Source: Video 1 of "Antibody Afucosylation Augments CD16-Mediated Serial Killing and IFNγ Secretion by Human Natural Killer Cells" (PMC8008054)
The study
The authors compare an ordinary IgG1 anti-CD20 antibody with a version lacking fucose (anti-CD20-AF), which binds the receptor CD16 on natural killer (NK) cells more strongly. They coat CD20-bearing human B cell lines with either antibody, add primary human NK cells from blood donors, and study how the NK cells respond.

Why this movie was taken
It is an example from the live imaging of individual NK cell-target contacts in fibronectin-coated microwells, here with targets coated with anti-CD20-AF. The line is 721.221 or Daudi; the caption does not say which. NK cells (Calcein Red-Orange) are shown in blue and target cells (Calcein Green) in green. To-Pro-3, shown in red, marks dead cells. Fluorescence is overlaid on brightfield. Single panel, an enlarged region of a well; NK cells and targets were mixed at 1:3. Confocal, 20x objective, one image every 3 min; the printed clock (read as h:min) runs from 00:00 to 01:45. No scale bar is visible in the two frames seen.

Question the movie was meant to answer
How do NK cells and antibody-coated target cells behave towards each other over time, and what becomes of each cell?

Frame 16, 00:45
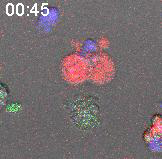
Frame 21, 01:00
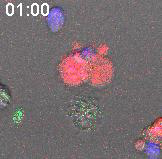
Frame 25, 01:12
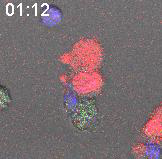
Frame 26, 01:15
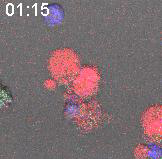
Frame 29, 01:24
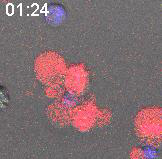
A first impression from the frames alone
An NK cell apparently kills a second target while still tethered to its first corpse. Seen: the NK cell stays on the first corpse after lysis. By 01:12 it lies against the lower target with a strand back to that corpse. The target has lost nearly all its Calcein Green and taken up weak To-Pro-3 at 01:15, and is strongly stained at 01:18. Established: NK cells can kill serially, and CD16 shedding aids detachment from antibody-coated targets. Inference: release may not be needed before a second strike, so a cell that detaches poorly need not be a poor killer. An assay that scores only detachment would miss this. It is one cell, and the target already looked stressed.

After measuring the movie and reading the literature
Killer cell kills twice without clearly letting go
One natural killer cell, staying beside its first dead target, reaches a neighbouring antibody-coated cell that dies within minutes; the source paper already says this sometimes happens and shows it in other videos.

What cannot be tested comes first: whether the NK cell was still joined to its first corpse at the second kill, and whether it delivered the lytic hit. Both would need 3D imaging and a degranulation reporter. This is one NK cell and one second kill.

Natural killer cells that destroy antibody-coated targets are usually pictured as killing, letting go and moving on. Here the first target is red by 00:18, and from 00:36 to 01:09 the NK cell is against that corpse in 12 of 12 frames. The corpse then shifts and rotates, the NK body swings round it, and at 01:12 it lies on the lower target for the first time. To-Pro-3 in that target is flat until 01:12, jumps at 01:15 and doubles by 01:18. No other NK cell is seen beside it. The order, contact then membrane failure, is well supported.

Three results go the other way. At 01:12 the NK body is about 2 pixels clear of the corpse, bridged only by a faint strand. After that the two red cells merge in the masks and attachment can no longer be measured. And the green dye did not vanish at 01:15: about 70% had gone before contact. Two of two bystanders in other movies fade as well without turning red, though the Video 3 bystander had lost only about half by the same age, so some prior stress is not excluded.

I put 85% on this NK cell having killed the second target and 65% on its having done so still attached. The main rival is a cell that had just let go but stayed adjacent.

The behaviour is not new. The source paper says NK cells occasionally kill a second target without prior detachment and offers Video 3, plus Videos 7 and 8 in gel. Of five other movies opened, Video 3 shows it clearly, the cell travelling with its corpse to a live target that then breaks up. Video 8 is plausible. In Video 7 I could not confirm it; Videos 2 and 10 show other sequences. The group's 2018 paper describes two kills without release when shedding was blocked.

The inference that poor detachers need not be poor killers is reasonable but untested here. The paper scores detachment and kills separately, and blocking shedding significantly cut only cells making three or more kills. What remains uncounted in the figures viewed is how often second kills happen while attached; this one cell cannot say.

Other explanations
(1) It released between 01:09 and 01:12 and merely stayed adjacent (about 20%). For: 2.2 px gap at 01:12 and 2.2-2.8 px at 01:33-01:36. Against: faint strand at 01:12; contact in 12 of 12 preceding frames; gaps are near the segmentation limit.
(2) The target was already dying and lysed by coincidence (about 10%). For: ragged outline, green at 0.27-0.31 by contact, further down than the Video 3 bystander at the same age. Against: 2 of 2 bystanders also fade without turning red; dye flat for 72 min then jumps.
(3) Another NK cell or an earlier out-of-plane contact (about 5%). For: 2D only, very fast death. Against: none seen in the frames viewed.
(4) Imaging artefact (under 3%): no repeats or jumps; the first target shows the same red rise.

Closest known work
Nearest: PMC8008054 itself (opened) - same behaviour, same assay, stated in text and shown in Video 3. Left as new: only that Video 1 may contain another example, which its legend does not mention. 
PMC6122987 (opened by passage): with TAPI-0, an NK cell contacted two targets, killed both (42 and 114 min) and could not detach; both contacts preceded the first kill and shedding was blocked. 
PMC1828617 (opened by passage): NK cells can contact two or more targets at once, kill strictly in sequence, and some stay attached after lysis; a second kill while attached is not spelled out in the passages read. 
PMC5059872 (not opened; search opening only): describes T cells as needing to detach first.

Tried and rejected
Green loss as a lysis marker: rejected. Corpse-NK gap as a test of attachment: works up to 01:12, where it came out against (2.2 px), and fails afterwards because the red masks merge. Strand segmentation: inconclusive. Left-edge target as bleaching control: too noisy, edge-contaminated. Video 7 as a supporting case: withdrawn after the close view.

